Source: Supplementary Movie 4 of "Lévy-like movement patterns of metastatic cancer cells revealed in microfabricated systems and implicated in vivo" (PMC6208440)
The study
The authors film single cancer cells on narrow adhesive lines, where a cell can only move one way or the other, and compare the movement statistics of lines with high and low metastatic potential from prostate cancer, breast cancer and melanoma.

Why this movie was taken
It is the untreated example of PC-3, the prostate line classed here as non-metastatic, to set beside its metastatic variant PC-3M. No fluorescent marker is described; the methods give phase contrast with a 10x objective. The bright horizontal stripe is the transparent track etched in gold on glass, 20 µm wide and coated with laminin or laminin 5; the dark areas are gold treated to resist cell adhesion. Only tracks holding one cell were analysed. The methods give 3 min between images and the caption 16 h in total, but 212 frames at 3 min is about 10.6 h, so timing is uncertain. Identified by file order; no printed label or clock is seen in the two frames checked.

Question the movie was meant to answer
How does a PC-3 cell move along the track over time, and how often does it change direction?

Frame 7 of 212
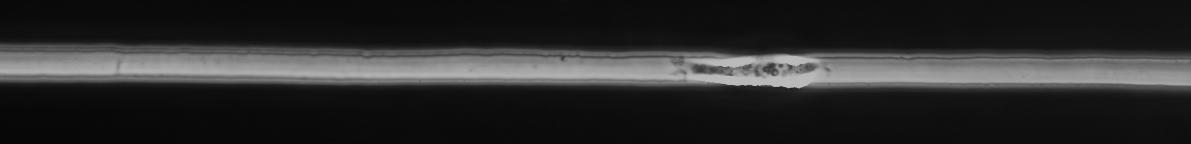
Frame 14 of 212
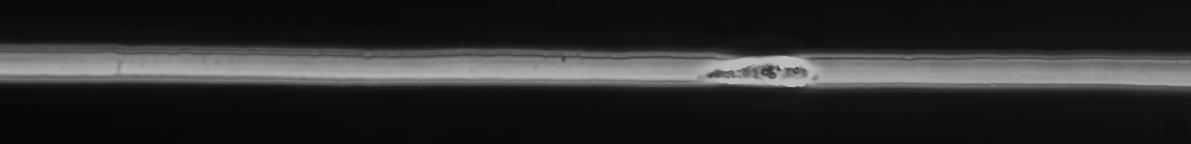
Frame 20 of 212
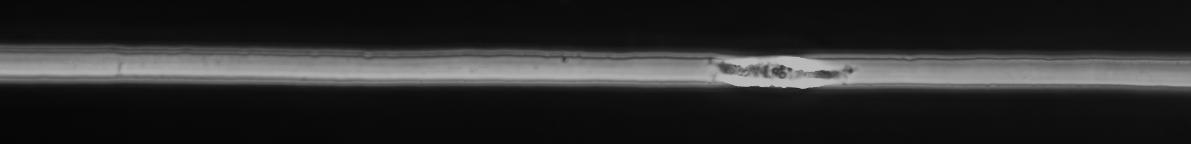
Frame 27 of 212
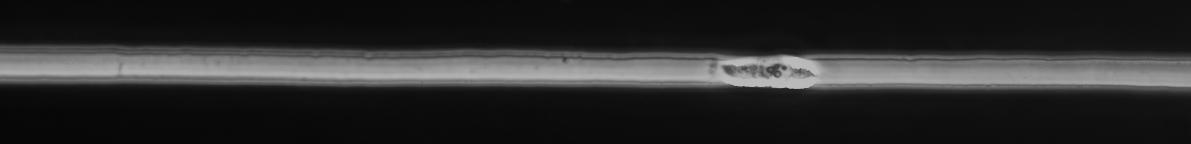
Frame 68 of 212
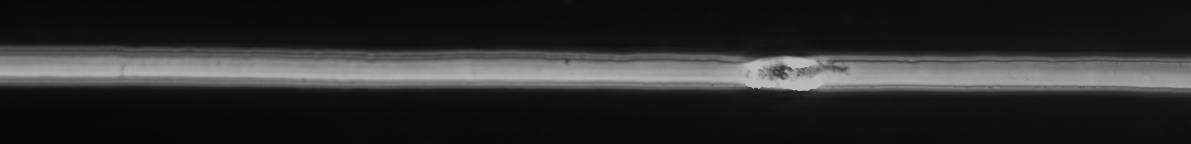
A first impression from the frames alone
First-run processes stop near the same place on the track all movie long, even as the body shifts toward it. Seen: in the sampled frames where this process is long (7, 31, 61, 115, 139, 163, 181, 205), its tip ends within a stretch of roughly 10-15 µm of track. The body's turning points meanwhile move toward that side by much more than a few micrometres late in the movie. The notes follow the body and do not report this fixed outer limit. Known: other adherent cells can modify the substrate they have crossed and turn back at the edge of their own footprint. Inference: the cell may be confined by a memory in its substrate, such as deposited or remodelled matrix, or by a local change in laminin. Alternatives are chance and a maximum process length, although a pure length limit should move with the body.

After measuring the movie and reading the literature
Process reach moves with cell, not the track
In one prostate cancer cell rocking on a narrow line, 8 of 18 left-hand processes ended in the same 13 µm of track, but when processes are chosen by length rather than by where they end, their reach moves one-for-one with the cell, so no fixed left-hand limit is shown.

What cannot be settled comes first: the movie holds one PC-3 cell and no view of the matrix. Substrate memory needs conditioned tracks, staining or a second cell at the same place, and none is available.

The cell rocks. Its body swings about every 25 frames, more regularly than a persistent random walk would (P 0.002). Its ends oppose each other: after 8 of 11 long left extensions the right tip advanced at least 20 px within 8 frames; after 3 it did not.

The first reader saw left processes stopping at one place while the body approached. After registration and tracing of every frame, 8 long left excursions do end within 22 px, about 13 µm, while the body covers about 17 µm. Their tips vary less than shuffled lengths predict (P 0.013; 0.025 with a second body measure). That band is real.

The inference fails the missing test, which I then ran. Those 8 of 18 detected left excursions were singled out largely by where they ended. Chosen by process length, 9 to 13 excursions have tip positions that follow the body with slope 0.99-1.10 (for twelve, 1.00 +/- 0.27), and the reduced scatter disappears (P 0.46-0.78). The left limit therefore moves with the body, which is the reader's own refutation condition. The last excursion also passes the former limit by about 5 µm.

Some measurements oppose this reading. On the left, a frame-by-frame collapse model cannot separate track position from length. On the right, position does predict collapse beyond length (p <0.001, overstated because neighbouring frames are not independent). The right tip returned to 886-889 px three times, and 14 of 32 excursions end within 15 px of one of the two outer positions. Yet the right reach later fell to 840 and 823 px as the body left.

The plain account is a seesaw cell with limited, variable reach. Such two-ended oscillation is described for MDA-MB-231 cells. Turning at a self-made footprint is described in MDCK and other cells and stays possible here, mainly for the right side. The bare track shows no evident mark at the left limit. No other movie showed a fixed limit (0 of 4), though one B16-F0 cell held a similar reach for a time.

The source paper plots PC-3 positions, mean square displacement and persistence times, not tips. What remains new is at most one example in another cell line.

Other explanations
(1) Footprint or substrate memory (about 18%). FOR: published on 20 µm lines (PMC8257581); left position of frame 8 is passed only in frames 206-207; right tip returns to 886-889 three times; right position effect; PC-3 cells had 16 h on the track before filming. AGAINST: left slope about 1 by length; 18 of 32 excursions collapse more than 15 px short of the outer positions, though some precede the outer right position being reached; right reach retreats to 840 and 823. Decisive tests not possible here. (2) Local laminin or track change (about 7%). FOR: right position effect. AGAINST: no evident mark on the registered bare track at 660-690 px (laminin is not visible); an edge bump lies at about 910 px, 20 px beyond the right limit. (3) Chance plus selecting excursions by end point (about 10% as the whole story; it does account for the left statistic, which disappears under selection by length). (4) Drift or detection artefact: rejected.

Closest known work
PMC8257581 (passages opened), nearest to the claim: MDCK, Caco2 and a subset of RPE1 cells oscillate on lines, turning at the edge of their own footprint. Same: single cell on a narrow line, sawtooth motion in a bounded span. Differs: they test conditioned substrates and stain matrix; here neither, and the left reach follows the body. PMC11062138 (passages opened), nearest to my reading: MDA-MB-231 cells with both ends oscillating, protrusion competition, periods 10-60 min; here 25 frames (75 min if 3 min/frame, timing uncertain). PMC7153896 (passages opened): MDA-MB-231 reverse at real lane ends. PMC12757058: abstract only, seesaw protrusion competition. Left as new: at most a single PC-3 example of a known behaviour.

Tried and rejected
Two early tip detectors failed (wrong track rows; gaps at faint process necks) and were replaced by a check. First halo-body measure gave missing values, redone in a check. Stage drift and a visible track mark at the left limit rejected; no exact duplicate frames (minimum frame difference 0.59 grey levels). Constant process length rejected (63-86 px). My earlier intermediate slope of about 0.5 is withdrawn as evidence of partial anchoring, since it depends on end-point selection. My earlier wording that many reversals fall well inside the span is replaced by counts: among the 19 listed long excursions (11 left, 8 right) only 5 end more than 15 px short of 673 or 889; among all 32 detected, 18 do.

